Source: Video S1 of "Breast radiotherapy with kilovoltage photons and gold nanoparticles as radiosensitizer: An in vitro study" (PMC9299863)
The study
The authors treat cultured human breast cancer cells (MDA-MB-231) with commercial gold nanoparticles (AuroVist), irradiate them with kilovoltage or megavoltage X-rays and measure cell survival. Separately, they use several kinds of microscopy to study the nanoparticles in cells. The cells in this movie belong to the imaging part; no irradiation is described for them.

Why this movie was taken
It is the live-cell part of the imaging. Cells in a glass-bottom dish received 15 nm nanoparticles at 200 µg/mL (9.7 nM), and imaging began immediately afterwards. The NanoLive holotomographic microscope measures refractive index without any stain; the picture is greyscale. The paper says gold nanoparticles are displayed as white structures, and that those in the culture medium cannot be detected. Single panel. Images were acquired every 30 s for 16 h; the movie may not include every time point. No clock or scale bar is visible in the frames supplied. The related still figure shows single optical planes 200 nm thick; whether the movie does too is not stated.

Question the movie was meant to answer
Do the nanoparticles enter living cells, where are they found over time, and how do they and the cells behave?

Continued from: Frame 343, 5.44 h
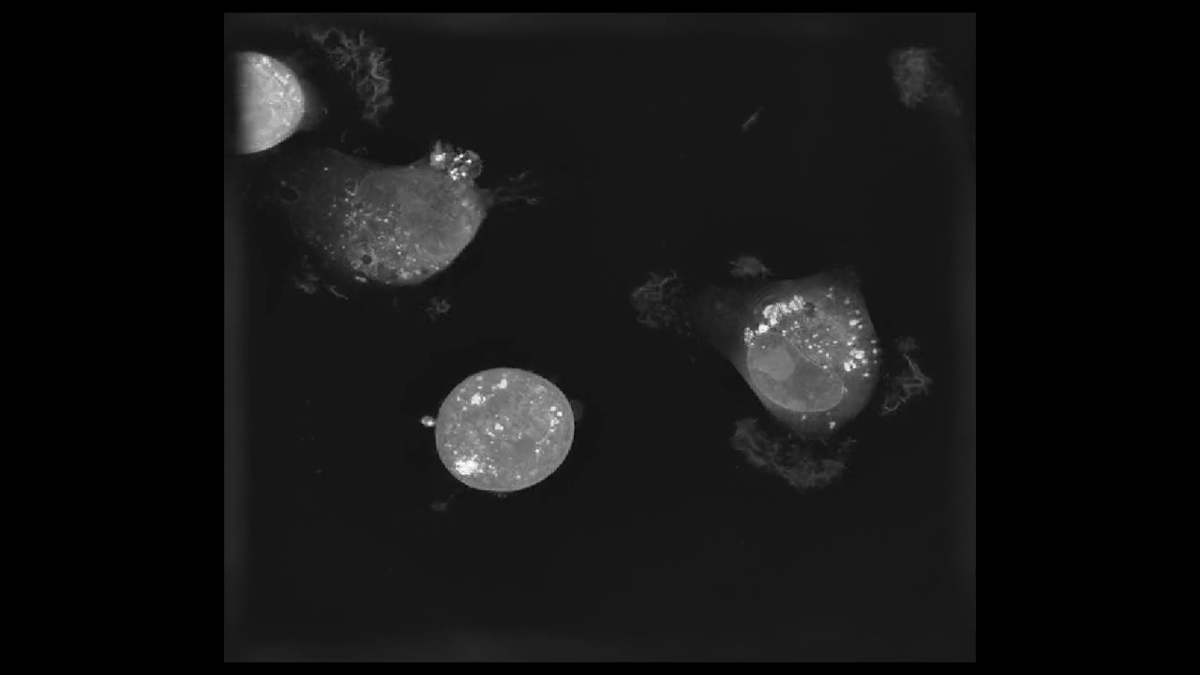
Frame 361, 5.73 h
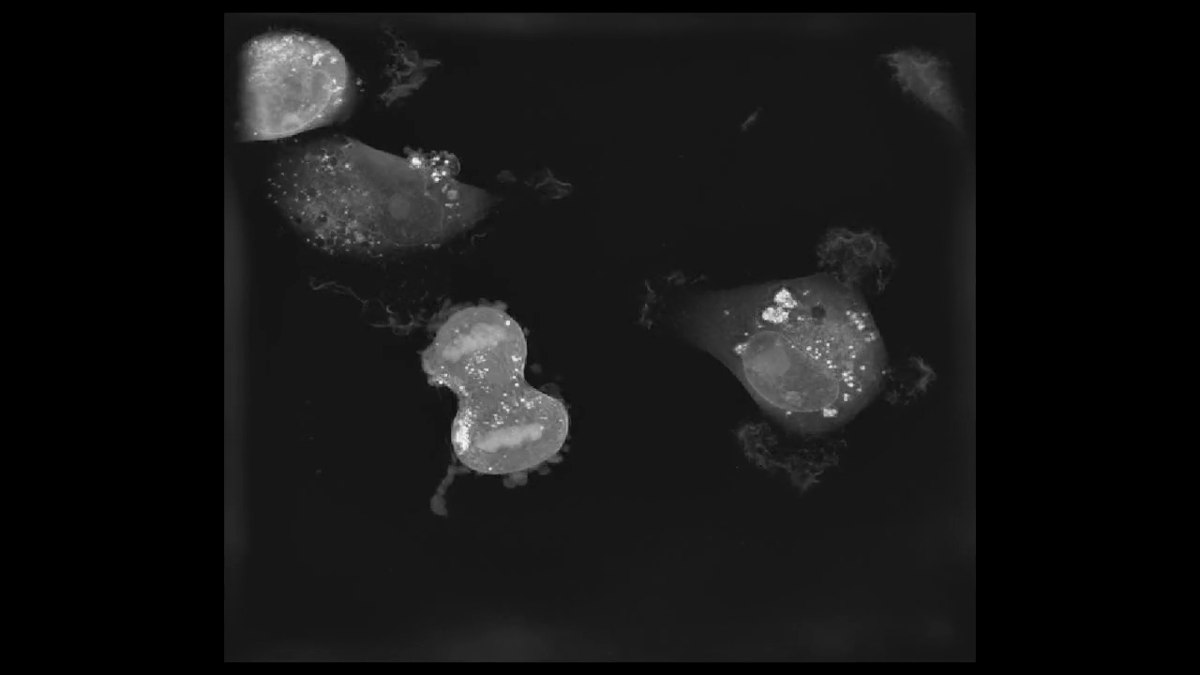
The spindle cell is dividing, which confirms that its rounding was mitotic. Between 5.64 and 5.68 h a dense band becomes clear near one pole, and by 5.73 h two parallel chromosome masses sit near opposite poles of an elongated cell with a deep cleavage furrow. This is late anaphase to telophase: the spindle probably pulled and pushed the chromosomes apart while a RhoA-driven actomyosin ring constricted the middle, within minutes. Blebs crowd both poles, where they may relieve the pressure that furrowing creates. Small granules lie mostly between the chromosomes, but the brightest clump falls to one daughter, so any gold-loaded endolysosomes could be inherited unequally. Division need not add gold, only partition it. The bead on the mother's margin is carried to the furrow.

The triangular cell redirects its ruffles to its flank from 5.49 h and re-extends its former tail, and it still contains several vacuoles. The uppermost cell slides back beside it.

The rounder cell compacts its perinuclear granules into two bright clumps and opens ruffles at a new corner. Endolysosomal clustering fits, but uptake remains unproven.

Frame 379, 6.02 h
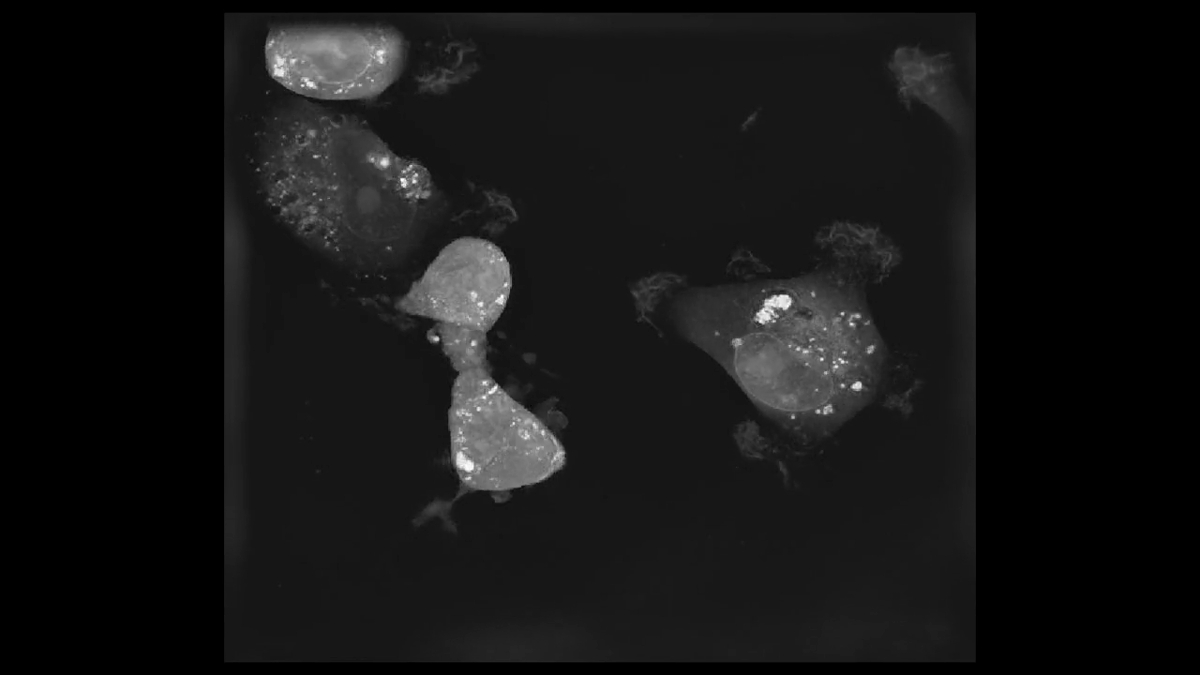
The spindle cell's daughters finish furrowing, rebuild their interiors and draw apart. The furrow has closed to a narrow junction by 5.78 h; the chromosome bands blur by 5.83 h and are no longer distinct by 5.87 h, probably as chromatin decondenses inside re-forming nuclei. The daughters then turn angular and lose most polar blebs, consistent with renewed adhesion. As they separate, a lumpy, granule-containing neck lengthens between them. It may hide a midbody, the usual last link, so final abscission is not shown. The bead that sat on the mother's margin now lies beside this neck. The brightest clump stays in one daughter, supporting unequal inheritance.

The triangular cell's re-extended tail ruffles at its tip, then retracts from 5.87 h as its body shifts toward the nearer daughter. The uppermost cell shows a clear nuclear outline ringed by granules, further evidence against mitosis.

The rounder cell draws its two clumps into one compact perinuclear cluster while ruffles strengthen at its tapered end and fade below. This could be endolysosome clustering, with or without gold.

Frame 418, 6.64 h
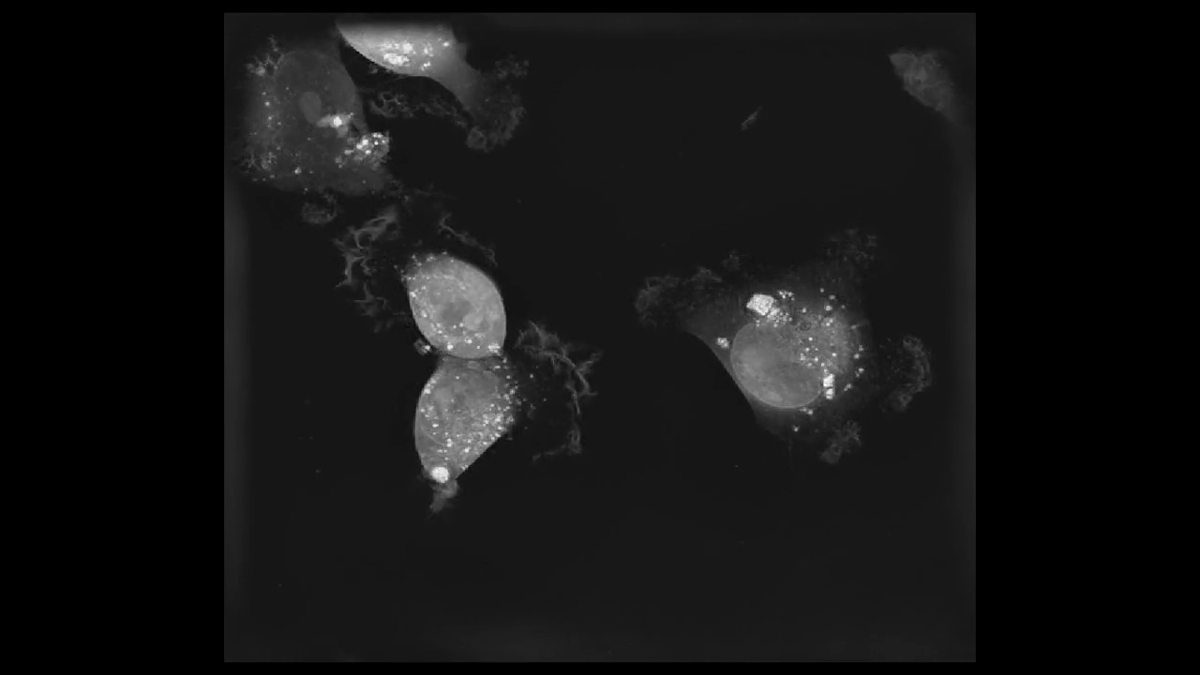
The daughters' separation proves temporary: they round and draw together as the neck shortens by 6.22 h, probably because cortical tension overcomes weak new adhesions. Nuclear outlines and nucleoli then become visible in both, confirming interphase rebuilding. From 6.34 h each daughter spreads in a different direction, one toward the triangular cell and the other sideways, with ruffles leading and granules following. The second keeps the brightest clump, which loosens and then packs at its tapered rear by 6.64 h. They remain in contact, so abscission is still unresolved. The bright bead beside the junction is not a midbody remnant: it was already on the mother's margin about two hours before she divided, so it is a surface-attached particle, old bleb or debris.

The triangular cell moves away from the daughters, and its vacuoles and granules become less evident, perhaps through vacuole shrinkage or a change in the depth imaged. The uppermost cell pushes cytoplasm into a new ruffled arm.

The rounder cell tightens its perinuclear cluster and assembles another on the nucleus's far side from 6.34 h. Gold-loaded endolysosomes would fit, but regrouping suffices.

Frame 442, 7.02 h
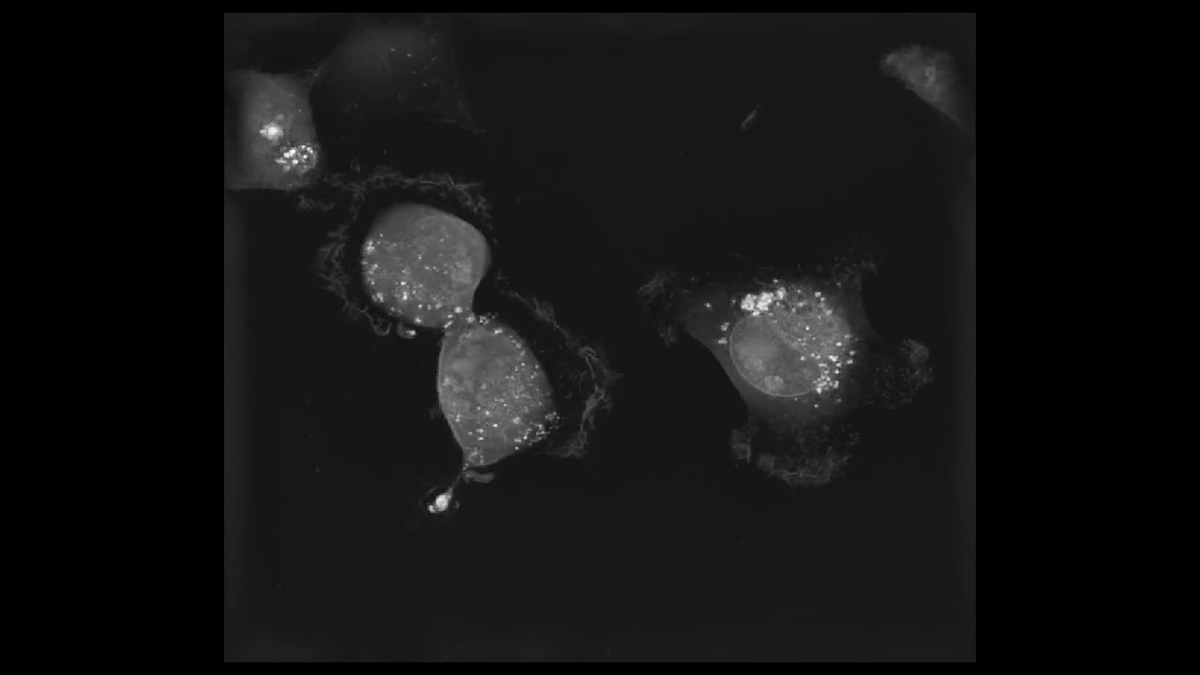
The daughters resume crawling in roughly opposite directions, and one strings its cargo out behind it. Ruffles spread around the free side of the daughter nearer the triangular cell; its body then advances, broadens and dims, consistent with actin-driven flattening. Its sister shifts toward its own ruffles, but from 6.77 to 6.83 h its tapered rear stretches out, carrying the inherited bright clump into a small bulb. By 7.02 h only a thread links bulb to cell, probably because rear adhesion resists contractility. This could precede shedding, but earlier tails were recovered. If the clump holds gold, detachment would reduce this cell's load.

The daughters' junction narrows, though abscission remains unproven; the bead stays beside the advancing daughter.

The triangular cell withdraws its ruffles, smooths its margin by 6.77 h and slides partly out of the field. The uppermost cell's bright dome gives way to a thin, dim sheet, probably through spreading.

The rounder cell opens a broad lower lamella while its perinuclear clumps loosen, again showing reversible packing rather than demonstrable uptake.

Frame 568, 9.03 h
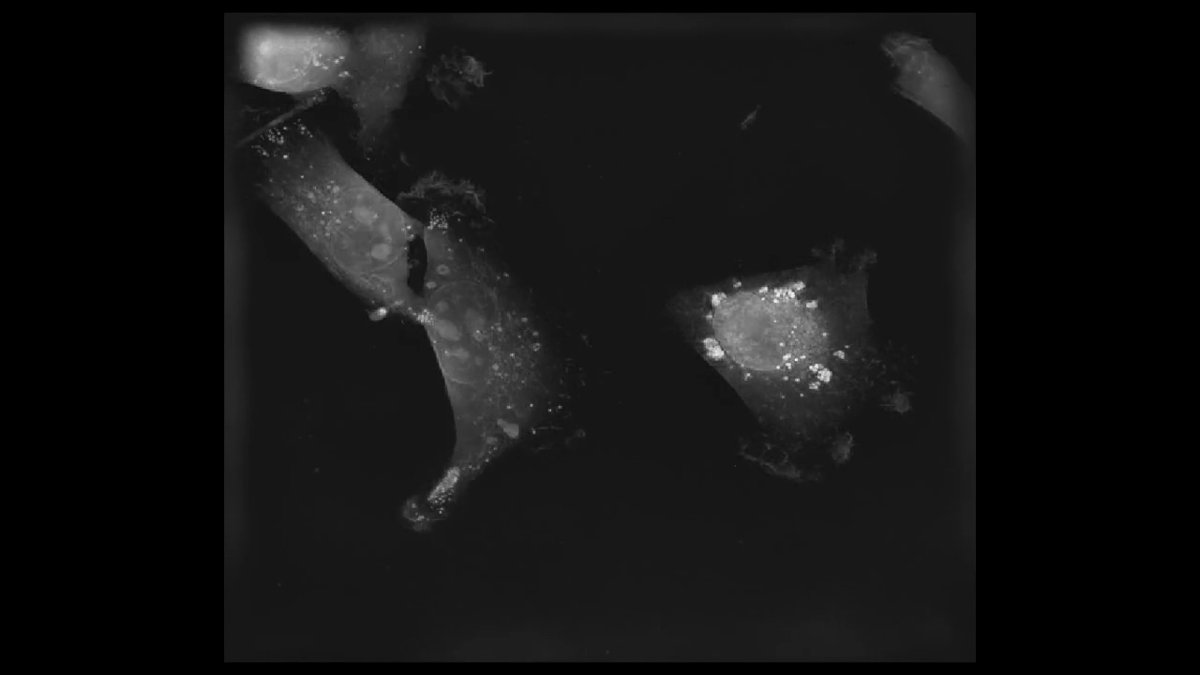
The daughters complete their post-mitotic flattening and recover polarity. Both spread and dim, showing large nuclei with several nucleoli, while their granules disperse. The upper daughter leads toward the neighbour above; granules enter its front by 7.6 h, and by 9.03 h its sides are taut and straight, suggesting renewed actomyosin tension.

The lower daughter does not shed its bulb. The thread thickens into a granule-filled tail by 7.36 h, and by 9.03 h this widens into an arm with a small ruffled tip. The bright clump has loosened into granules, so its cargo remains in the cell. Ring-shaped vesicles near its nucleus may be endosomes or macropinosomes.

The daughters overlap until about 8.69 h, then a gap opens between remaining contacts. Continuity across those contacts cannot be judged, so abscission is unresolved; the bead still rides beside one of them.

The rounder cell gathers granules into several coarse perinuclear clusters from about 8.02 h and loses ruffles on one side. Its bright-granule area is now roughly 30% above the first half hour, but it was briefly higher near 2 h while the cell was compact. Gold-loaded endolysosomes are more plausible, but the daughters show no matching gain, and clustering alone could suffice.

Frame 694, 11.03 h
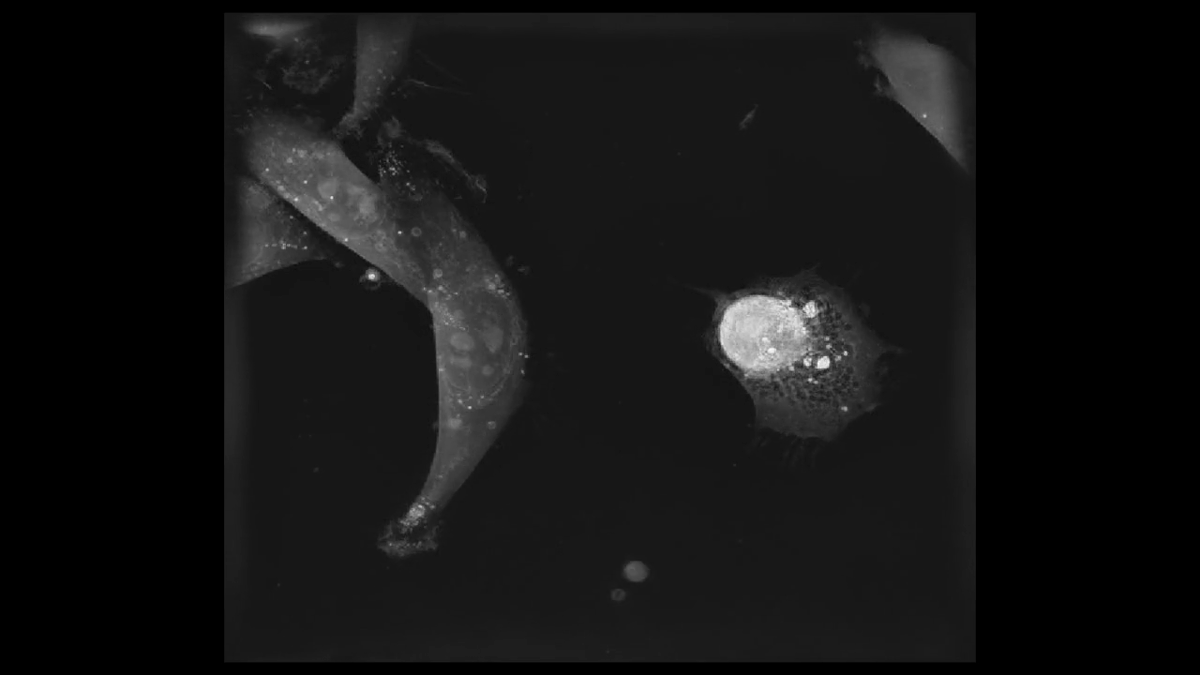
The rounder cell changes state rather than merely repolarizing. Its ruffles fade by 9.70 h and its margin draws in. The nuclear region brightens sharply between about 9.5 and 9.9 h, and only afterwards, from about 10.2 h, do small dark, low-index vacuoles spread through the cytoplasm until they fill it by 11.03 h. Its granule clusters first ring the nucleus, then become fewer and coarser, probably by merging or being masked. Rounding up of the cell centre or nuclear condensation, followed by water redistribution, would fit stress, early death or preparation to divide, but the cell remains attached. Gold toxicity, imaging stress and chance are not separable in one cell.

The daughters instead slide together, closing their gap by about 10.36 h and overlapping by 11.03 h. The lower one pulls in its side and becomes a crescent with ruffles at both ends, probably two competing actin fronts. The bead leaves their junction by 9.70 h; abscission is still unproven. An incoming cell's thin extension reaches the lower daughter by 10.70 h, then withdraws, while a granule-rich cell edges in beneath the upper daughter from about 10.4 h.

Neither daughter gains obvious bright clusters; their granules have become sparser and dimmer as they flatten.

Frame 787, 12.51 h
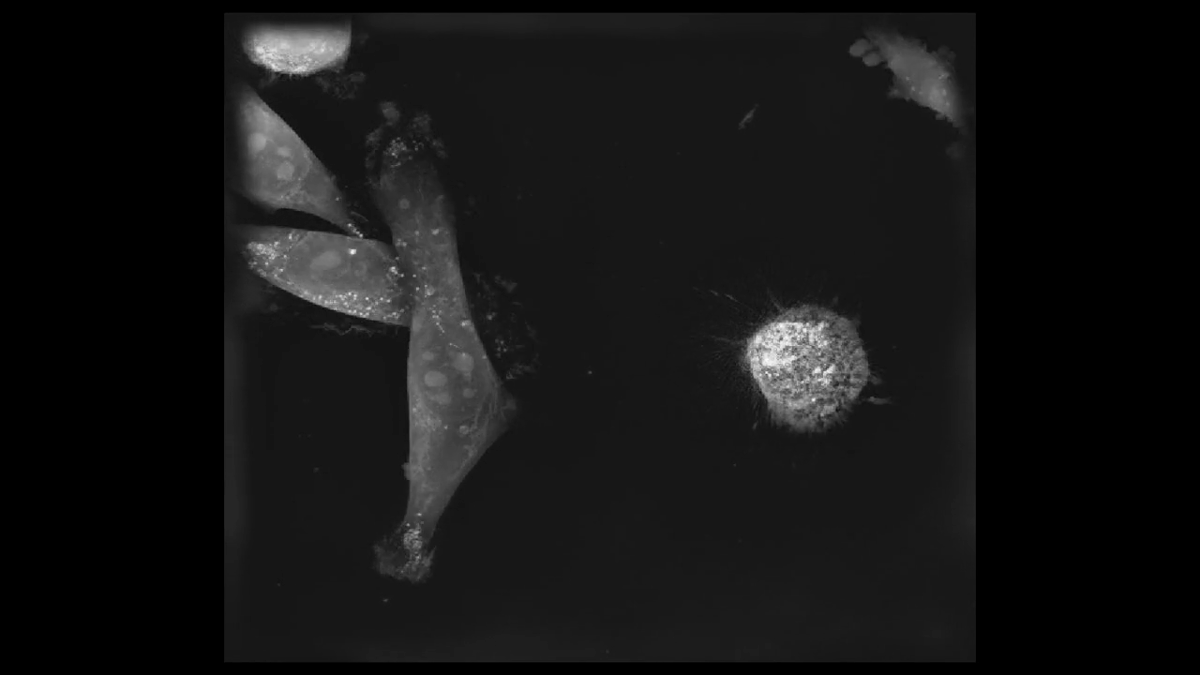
The rounder cell now gives up its spread shape. Its cytoplasm remains vacuolated while its margin draws inward. Its bright nuclear region loses definition after 12.02 h, and by 12.51 h it is a mottled, granular disc surrounded by retraction fibres. Contractility with adhesion loss probably drives this. Death would fit the vacuoles, but mitotic entry is also possible; neither chromosomes nor clear apoptotic blebs are resolved.

The lower daughter straightens from a crescent, keeping ruffles at both ends. Its sister narrows, pulls away and leaves a visible gap by 12.51 h, the best evidence yet for completed abscission, although an out-of-plane thread could be missed.

The granule-rich cell slides beneath or beside the upper daughter and meets the lower one. As it does so, from about 11.5 h, ruffles containing granules open beyond the lower daughter's far side, set off from her sharp margin; they are probably this cell's leading edge emerging from under or over her. The bead comes within its outline by 11.53 h and then shifts inward, suggesting engulfment or attachment to its surface. Its many peripheral granules could include gold-loaded endolysosomes, but it arrived without a baseline, so cell-to-cell differences cannot show uptake.

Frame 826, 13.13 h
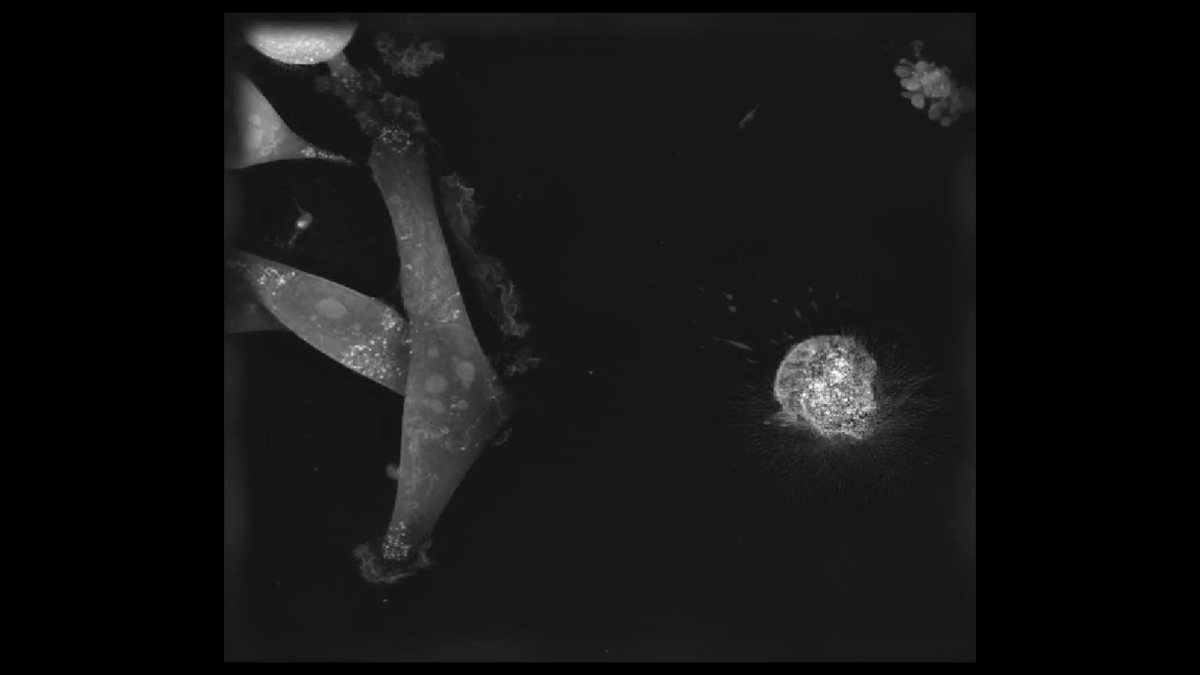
The rounder cell continues to contract. By 12.93 h it has a smaller, smoother outline, and radial retraction fibres surround it, probably as cortical tension pulls it off weakening adhesions; the finest radial haze around it may be optical, from a body rising out of the imaged depth. It stays densely granular with no chromosomes or blebs resolved, so mitosis and death both remain possible.

A cell at the opposite upper edge, not described before, looks clearly sicker. Smooth at 12.3 h, it bears a few blebs by 12.5 h that multiply by 12.83 h, and by 13.13 h it is a shrunken cluster of rounded lobes, strongly suggesting apoptosis, in which caspase-activated ROCK typically drives blebbing. One cell cannot implicate gold.

The bead moves from within the granule-rich cell's outline to its margin, and by 13.05 h it stands clear with a short stalk, so it was probably surface-attached, not engulfed. The cell's granules concentrate near the lower daughter, still ambiguous for gold, and a long ruffle persists beyond that daughter's far side, again probably its leading edge.

The upper daughter's tip briefly touches its sister at 12.61 h and recoils by 12.72 h. It then re-extends, filled with granules, to another point on her side, touching or nearly touching her by about 13.1 h.

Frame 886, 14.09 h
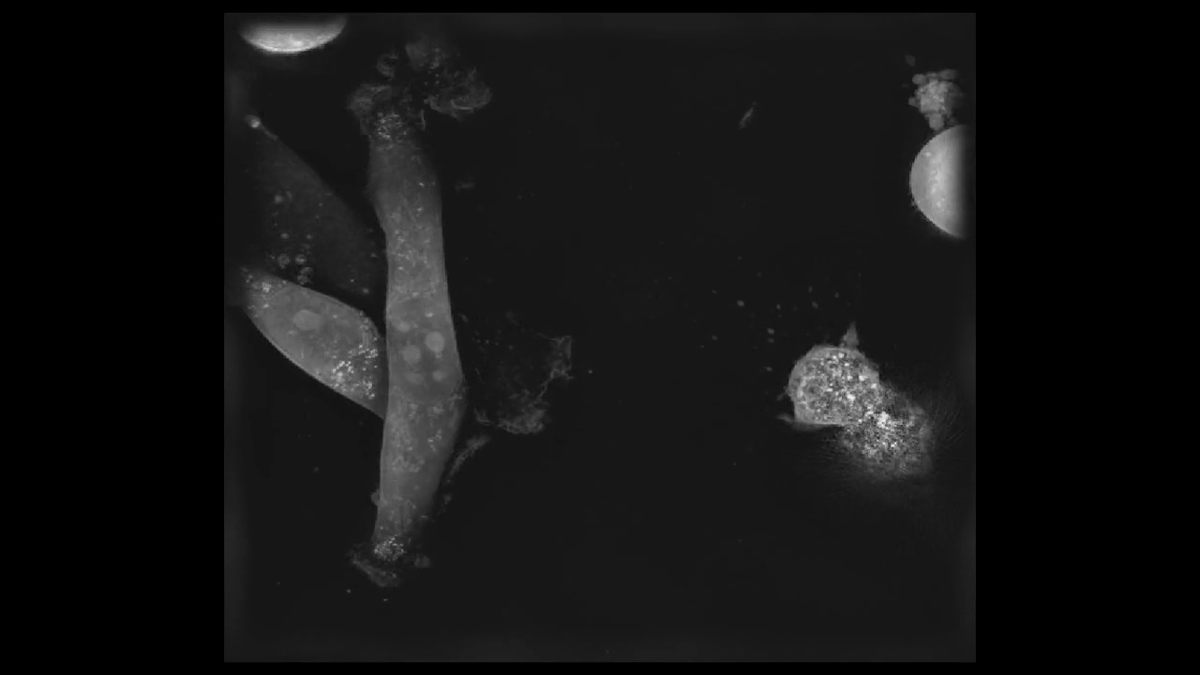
The rounder cell becomes two-lobed. A bulge appears by 13.61 h; by 13.77 h a constriction separates two granular bodies, and by 14.09 h they are nearly equal. That speed fits cytokinesis, but no chromosome masses are resolved, and one giant bleb could look similar, so division and death both remain open. Bright granules fill both lobes, so any gold would be shared between them.

The lower daughter straightens, and the ruffle beyond her side, probably the granule-rich cell's, spreads into a broad, thin lamella as actin assembly outpaces retraction there. Both of her own ends keep ruffling.

The upper daughter's tip stays close to its sister through 13.29 h, then recoils out of view by about 13.61 h. A dim sheet becomes evident there, perhaps another cell's lamella, with vesicles gathering at its base. The bead travels at this sheet's edge, so it is probably riding on it.

The blebbed cell condenses into a smaller, granular remnant, fitting late apoptosis. Beside it, from about 13.3 h, a smooth, bright, rounded cell enters from the field's edge and stays domed; it could be mitotic or only loosely attached, and no chromosomes are resolved.

